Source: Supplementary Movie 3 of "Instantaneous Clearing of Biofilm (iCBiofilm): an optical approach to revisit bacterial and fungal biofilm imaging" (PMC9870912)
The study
The authors soak bacterial and fungal biofilms in media that match their refractive index, so that light scatters less and thick biofilms can be imaged by confocal microscopy, in some cases while alive.

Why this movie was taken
It is a live-cell test of the method. Staphylococcus epidermidis SE21, a clinical isolate, was left to attach to a glass-bottomed dish for 4 h; unattached cells were washed off and fresh BHIG medium (brain heart infusion with glucose) containing 30% (w/v) iodixanol, the clearing agent, and 25 µM thioflavin T was added. Thioflavin T (green) stains bacterial RNA and so marks the cells. A title card comes first, then a single panel: a 3D confocal rendering in a box with X, Y and Z axes in µm (about 200 µm wide in X and Y). 40x oil objective, 37 °C, one stack every 30 min, 1.216 µm between planes. Scale bar 20 µm; a small colour bar is labelled Time.

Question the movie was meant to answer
How do the number, arrangement and height of the attached bacteria change, if at all, over time?

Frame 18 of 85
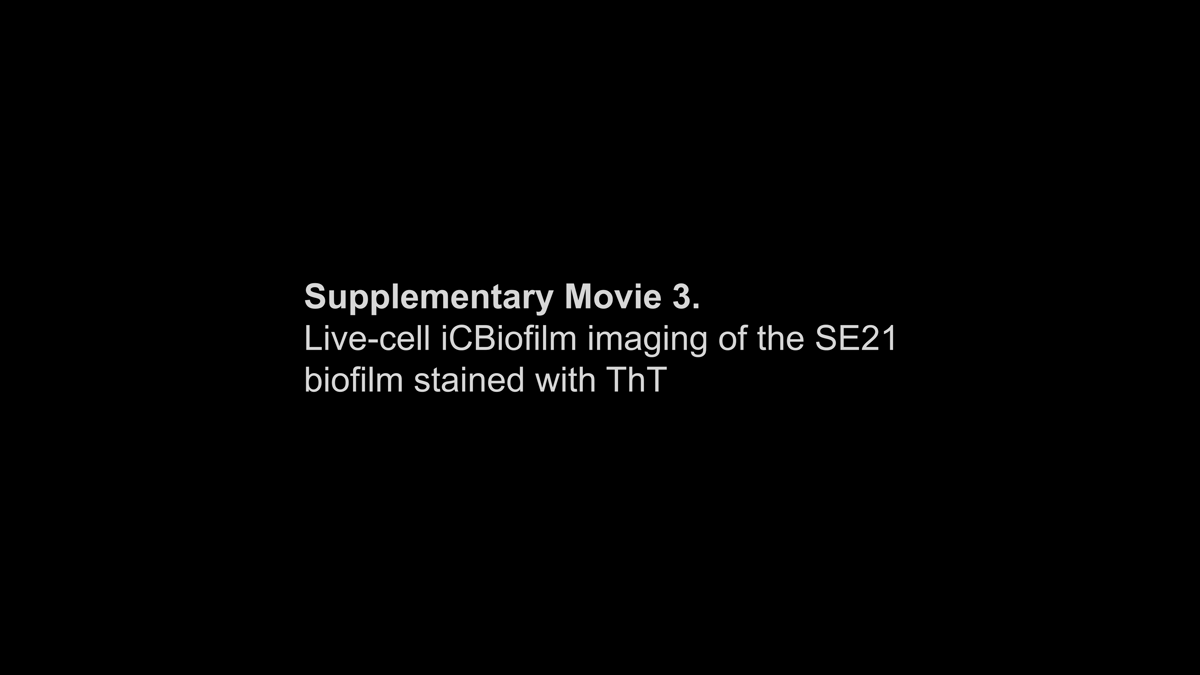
Staphylococcus epidermidis is a non-motile, roughly micrometre-wide coccus that lives on skin and causes device infections by building biofilms. In other work, its cells first stick to a surface through wall-anchored adhesins and the autolysin AtlE. They then divide in place, and because they cannot swim, daughters stay beside their mothers and form clusters. Many strains hold these clusters together with the polysaccharide PIA, proteins such as Aap, and extracellular DNA, although which of these SE21 uses is not given here. Glucose in the BHIG medium feeds growth and commonly promotes staphylococcal biofilm formation.

The experiment starts with cells that held on to the glass through 4 h of attachment and a wash, so any increase should come mainly from their division, with some resettling of shed cells. Thioflavin T binds RNA, so its signal reports cell bodies rather than matrix. Iodixanol matches the refractive index with little osmotic load, and the test is whether the bacteria still multiply, spread and pile upward in it.

This frame is only the title card, naming SE21 and ThT, so it shows no bacteria. From the protocol, the starting state is probably a sparse, thin layer of attached cells, which the first stack must confirm.

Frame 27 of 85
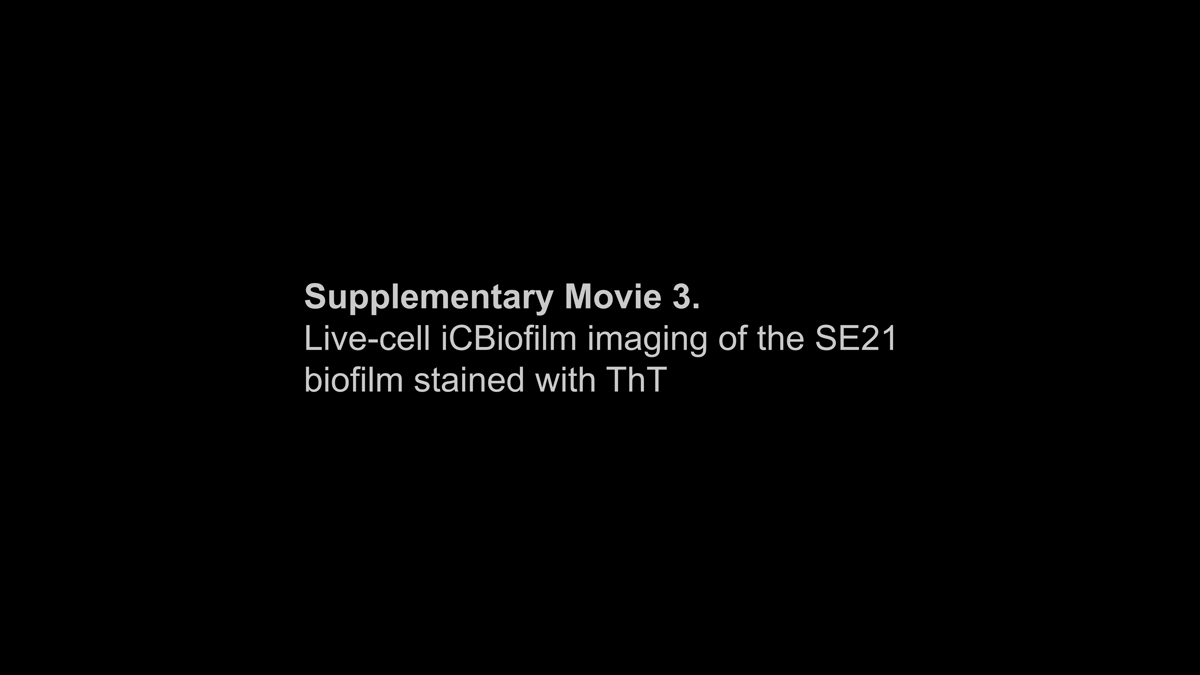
The bacteria have still not come into view: the title card only brightens and fades, so this interval says nothing about whether SE21 is dividing, spreading or piling up, and no culture time should be counted from it.

When the first stack appears, the number and spacing of thioflavin T-stained cells will set the baseline. In rich medium at 37 °C, S. epidermidis in other work often doubles in roughly half an hour to an hour, so successive stacks, 30 min apart, could be up to about one generation apart if iodixanol leaves growth unharmed. Clusters that enlarge around their founding cells would point to division in place, whereas new, isolated cells on bare glass would point to settling from the medium. Brightening without more cells or more occupied volume would be weaker evidence, since dye uptake or RNA content per cell could also raise the signal.

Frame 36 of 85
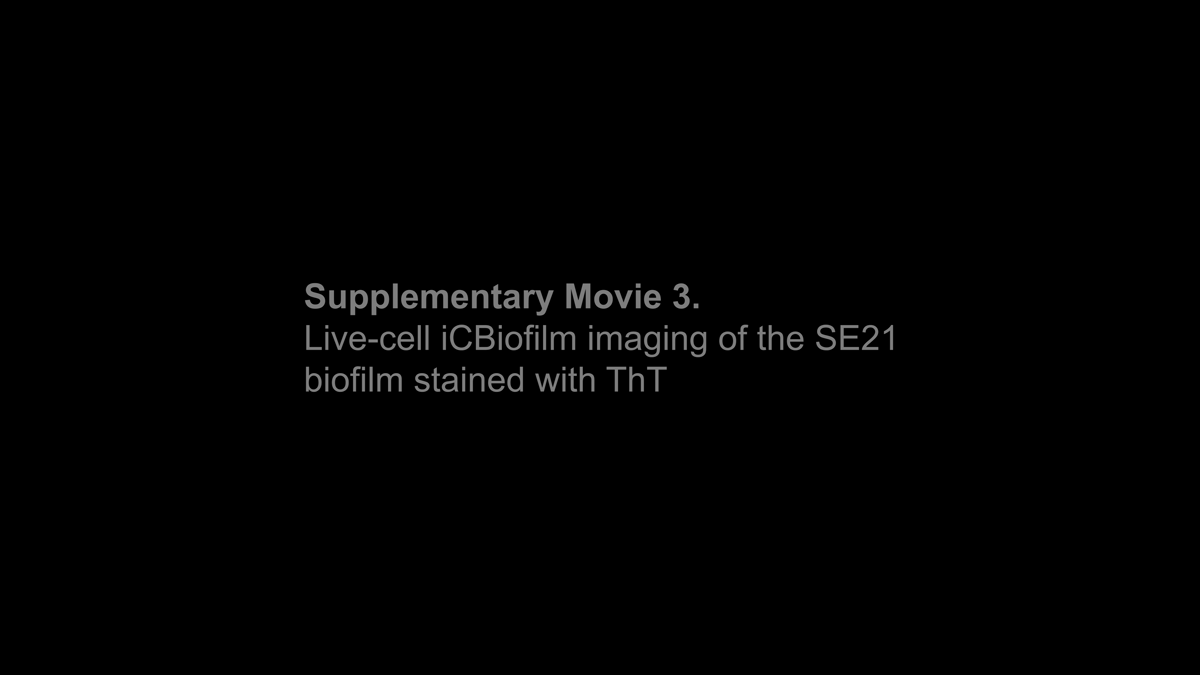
The SE21 bacteria are still not in view: only the title card is shown, and it is fading out, so this interval adds no evidence about division, spread or height, and no culture time has passed in it.

One point will matter for reading height once the stacks appear. An S. epidermidis coccus is a little under 1 µm across, and the planes are 1.216 µm apart, so a single layer of attached cells should occupy only one or two planes, blurred further by the microscope's poorer resolution along Z. A convincing rise in the biofilm would therefore need thioflavin T-stained cells several planes above the glass, as would be expected if daughters crowded off the surface and stacked on their neighbours. A small thickening of the layer would not be enough to separate stacking from optical spread.

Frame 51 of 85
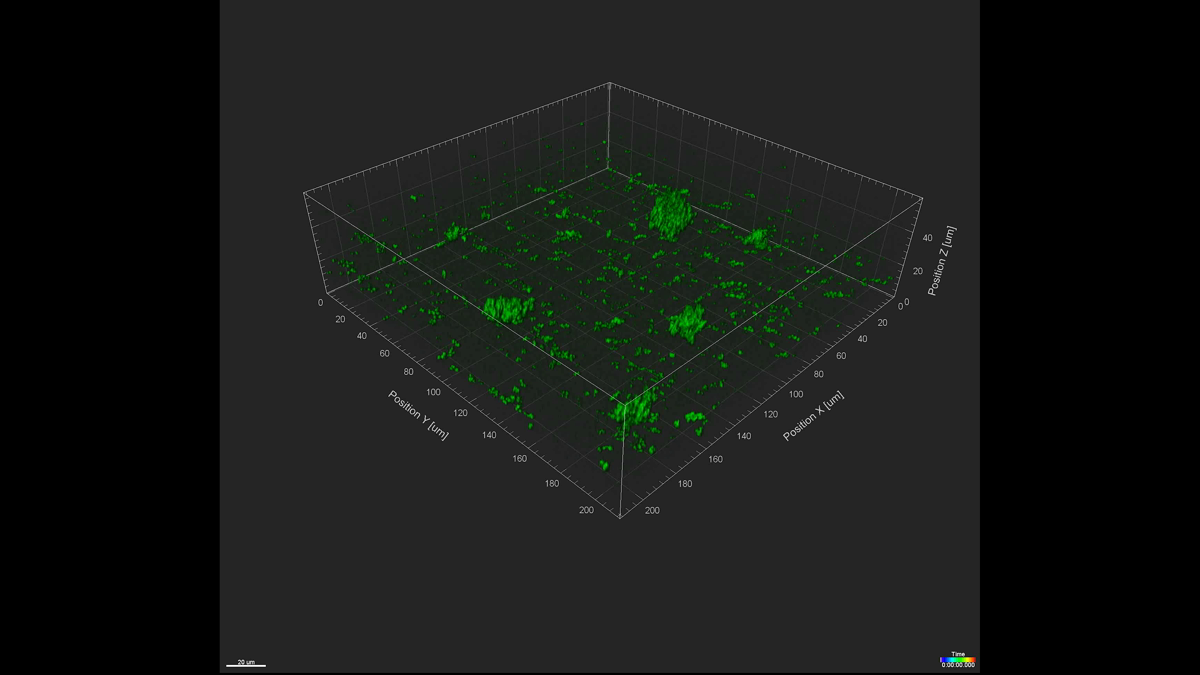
The SE21 bacteria now appear at time zero on the movie's clock, as a patchy community. Thioflavin T marks many single cells, small groups and short rows spread across the glass, with wide bare areas between them, plus about five much larger clumps, some roughly 20 µm across. My earlier guess of a sparse, thin layer fits most of the surface, but not these clumps, which appear to rise several cell layers, though blur along Z exaggerates their height. A couple of dozen dots also hang more than about 10 µm above the glass, so some cells are probably still afloat in the medium and could settle later.

The small groups are what a few rounds of division beside a mother cell would produce. The largest clumps could hold hundreds to thousands of cocci, probably too many for one founder to make in 4 h, so they more likely landed as aggregates or gathered passing cells. Their survival through the wash suggests firm cell-to-cell adhesion, but not which adhesin or matrix component provides it. This single stack sets the baseline and cannot yet show growth in iodixanol; filling of the bare glass or rising clumps would.

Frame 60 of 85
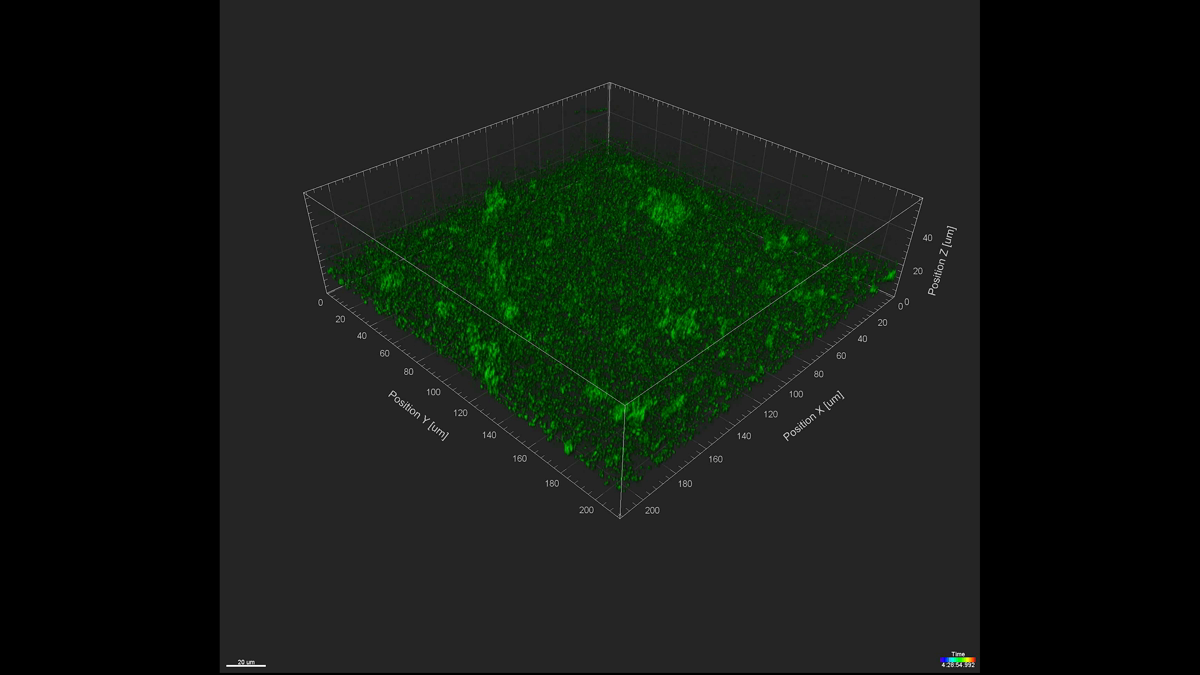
SE21 is multiplying in iodixanol: over about 4.5 h of culture, the scattered cells become a nearly continuous carpet. Seen from this angle, stained cells cover roughly a quarter of the central area at first and more than nine tenths by 3 h; later the gaps close more gradually as space runs out. Several successive divisions, at roughly an hour or less each, could plausibly supply this many cocci.

My earlier picture of daughters staying beside their mothers now looks too simple. Within the first half hour, dots spread between the founding groups and two large clumps stand where there were almost no cells, too soon for division in place. Floating or shed cells and aggregates probably settled, adding to local growth. Aggregates keep arriving: between 3.5 and 4 h loose, elongated clusters appear on or just above the carpet.

The original clumps do not enlarge, and two lose well over half of their visible area, through shedding or burial, so the gain is in the layer between them. That layer's upper edge stays level from about 3 to 4.5 h, so stacking is not yet clear. Thioflavin T signal becomes somewhat dimmer in the clumps, perhaps because more cells share the dye or it bleaches; dimming alone does not show death.

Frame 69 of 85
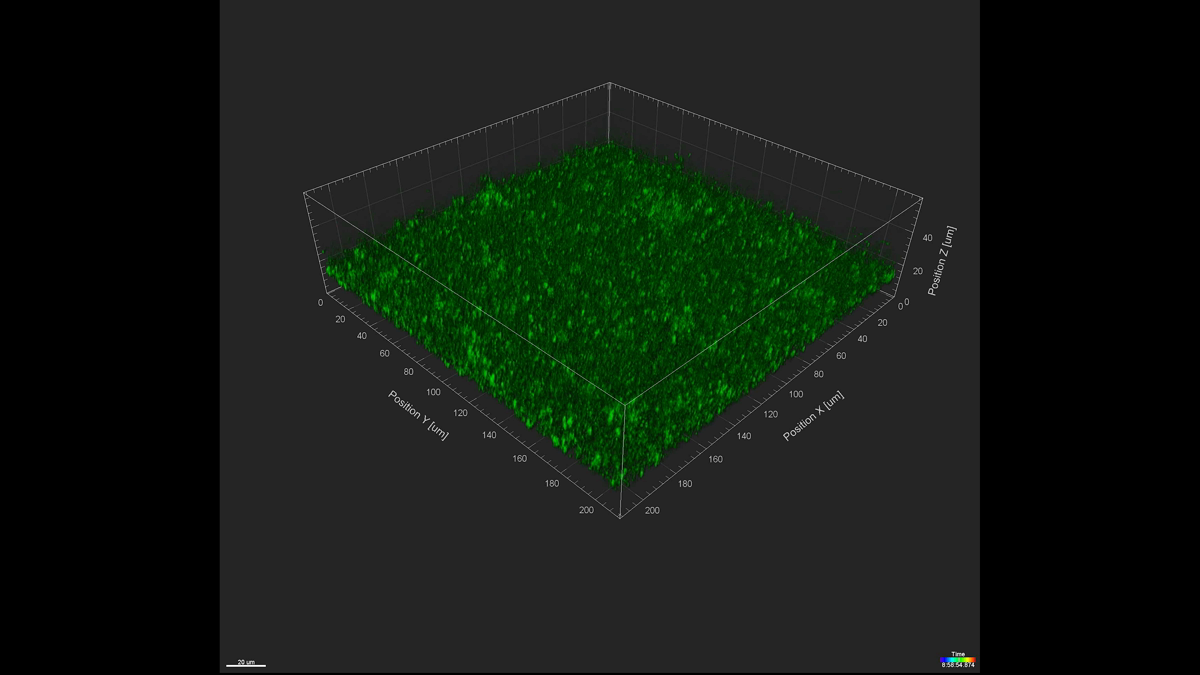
SE21 has shifted from covering the glass to building upward. The remaining gaps close by about 7 h, and the upper edge of the thioflavin T-stained carpet, steady at first, climbs about 4 to 5 µm between roughly 5.5 and 8 h while the glass level stays put. Z blur does not change from stack to stack, so this rise is real stacking of a few cell layers. With little free glass left, daughter cells are probably being pushed onto their neighbours and held there by matrix, which this dye does not report.

The rise continues past 7 h and levels off only after about 8 h, perhaps because crowding or falling nutrients slow division, though the tightly packed layer also makes new cells harder to see. The old clumps lose contrast as the surrounding layer rises and evens out; only traces of the largest remain.

Single bright cells or tiny groups now stand out against dimmer neighbours, many of them along the cut sides. They could hold more RNA or admit more dye through damaged envelopes. Healthy polarisation is a third possibility, because in other bacteria thioflavin T is used as a membrane-potential dye that brightens when cells hyperpolarise (PMC6511025). The signal cannot tell these apart.

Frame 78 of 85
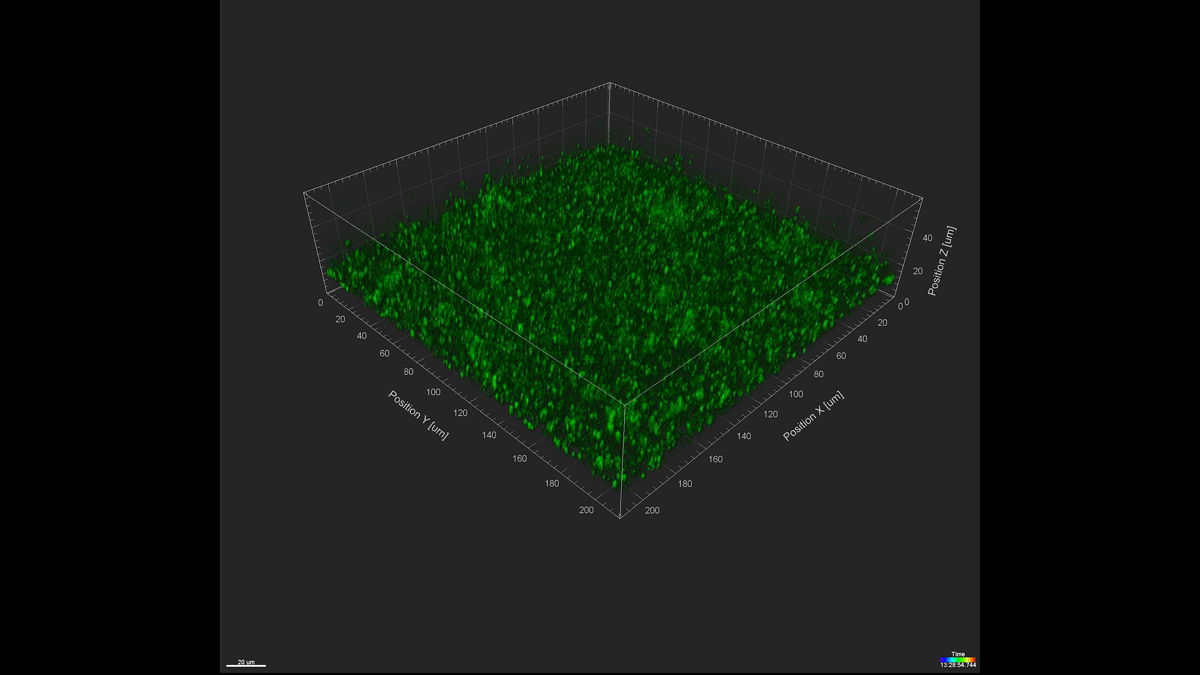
SE21 has stopped building visible height. From about 9 to 13.5 h the carpet stays continuous and its dense upper edge does not rise, perhaps even settling by about 1 µm, so the levelling noted earlier is now a plateau of the stained layer. Nutrient depletion, acid from glucose fermentation and crowding are plausible causes, as are stress from dye or repeated light, and slow division could be balanced by cell loss.

What changes instead is how alike the cells look. Bright cells and tiny groups gradually become more numerous across the top as well as the sides, while the stain between them fades. In starved E. coli, rRNA is partly degraded within hours (PMC9241543), so many cocci may be losing RNA while others retain it, stay more polarised, or admit more dye through damaged envelopes. Dye redistribution or bleaching could contribute, so dimming does not prove death.

The upper surface roughens as more and more cells stand several micrometres above it. About half of them keep their places for hours, so they are not simply floating past: matrix or poorly stained neighbours probably hold them there, and the rest come and go. Brighter patches persist where old clumps lay, suggesting that the packed community holds its cells largely in place.

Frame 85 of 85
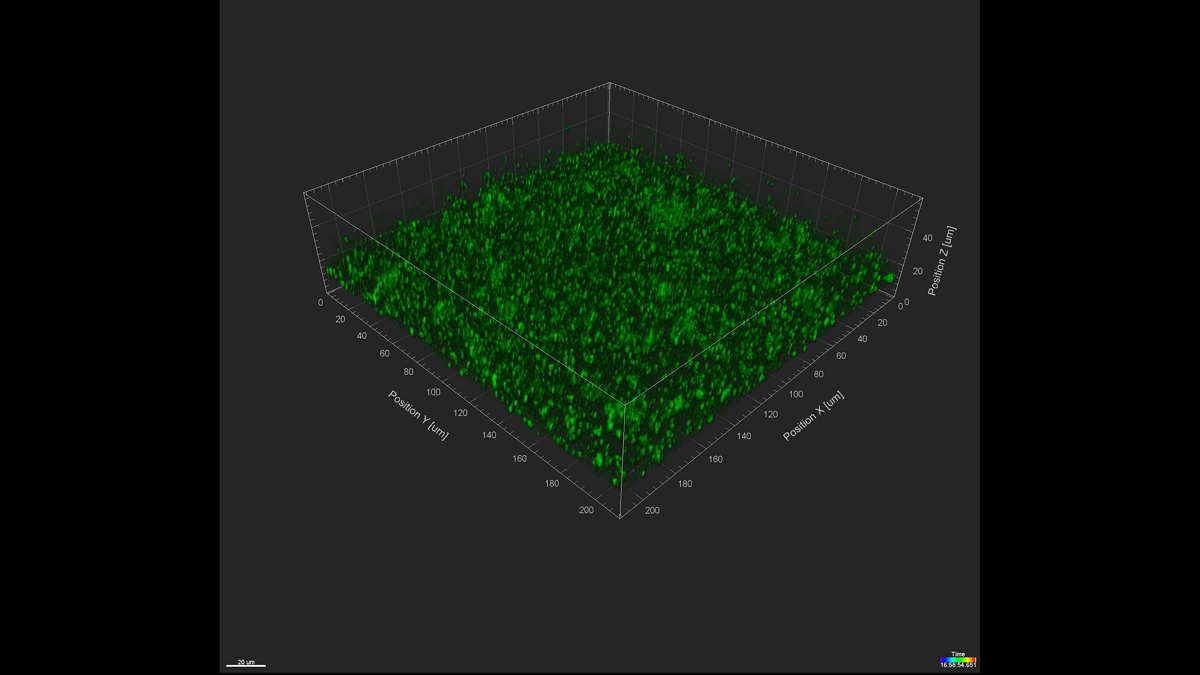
SE21 stays at its plateau from about 13.5 to 17 h: the stained carpet remains continuous and gains no clear height, so any remaining division is slow, balanced by loss, or adding cells that stain poorly.

The community is held firmly. Many bright cells and small groups on the cut sides, and the patch where a large old clump lay, keep their places for hours, as expected for non-motile cocci bound by matrix and neighbours. Even most of the cells standing above the surface stay put: about seven in ten are in the same place half an hour later, and about six in ten after 3 h. Matrix or dim cells must extend up to them; only the minority that come and go suggest loose attachment or exchange with the medium.

Staining becomes more uneven as the background between bright cells darkens, continuing the earlier trend. This could reflect RNA loss in starved cells, changes in membrane potential, dye redistribution or bleaching; a viability stain would be needed to separate these from death.

Overall, SE21 in iodixanol went from scattered cells and clumps to full cover, then stacked and stalled. The clearing medium therefore permits biofilm growth, though without an iodixanol-free control the movie cannot show that growth is unimpaired.

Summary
Staphylococcus epidermidis SE21 builds its biofilm without motility: attached cocci divide, adhesion and matrix hold many daughters nearby, and floating or shed cells can settle. At 0 h on the movie's clock, thioflavin T marked scattered cells, small groups and about five large clumps, with bare glass between them and some cells afloat. Most of that glass filled within about 3 h, and by 4.5 h the carpet was nearly continuous. Dots and clumps appearing on bare glass within half an hour suggest that settling added to division. The last gaps closed by about 7 h, and between about 5.5 and 8 h the upper edge rose 4 to 5 µm, a few cell layers, presumably because crowded daughters were pushed onto their neighbours. The stained carpet then stopped rising, plausibly through nutrient depletion, acid, crowding, or stress from dye and light. Late on, staining became uneven, with bright cells among dimmer ones, and more cells stood above the surface, most of them held in place. Matrix, nutrients and viability were not measured, so these mechanisms are inferred.

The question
Attached SE21 cells increase greatly in number, change from scattered cells and clumps to a continuous carpet, then thicken by a few cell layers before reaching a plateau. The movie answers this clearly for arrangement and partly for number and height. Frames 51 to 60 show the glass being covered, frames 61 to 67 show most of the thickening, and frames 69 to 85 show no further rise of the dense layer. No cells are counted; dense packing and uneven staining hide individuals, and Z blur makes absolute height approximate. The plateau describes the stained layer only. In the authors' companion movie of unstained SE21, imaged by reflected light, the layer more than doubles in visible height between 9 and 17 h, so this plateau may not be general: dye, light, a different dish or poorly stained upper cells could explain it. Growth clearly occurs in iodixanol, but without an iodixanol-free control, its normal rate remains untested.

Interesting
First, bright cells become more distinct from dim neighbours after about 7 h. This could mean different RNA content, different membrane potential, which thioflavin T reports in other bacteria (PMC6511025), or damaged envelopes admitting more dye. I am confident of the unevenness but not its cause; a viability dye, a ribosomal RNA probe, an independent membrane-potential dye and a constitutive fluorescent protein would help separate these, with reduced light exposure testing for bleaching.

Second, new dots and clumps appear away from founding groups within half an hour, and further loose clusters arrive near 4 h, suggesting settling of floating or shed cells. I am fairly sure for the clumps, and less so for single dots, since faint cells could have been missed at 0 h. Imaging every few minutes, with and without flow to remove floating cells, would test it.

Third, after about 9 h most cells seen several micrometres above the carpet keep their places for hours, so something unseen holds them. Matrix or dim cocci could fill that space, in which case the biofilm is taller than its stain shows. I am confident of the persistence, but uncertain of what supports them; a matrix stain together with reflected-light imaging of the same dish would tell. The large early clumps also fail to enlarge while the layer around them fills and rises, through slow division, shedding or burial; tracking labelled clump cells would separate these.

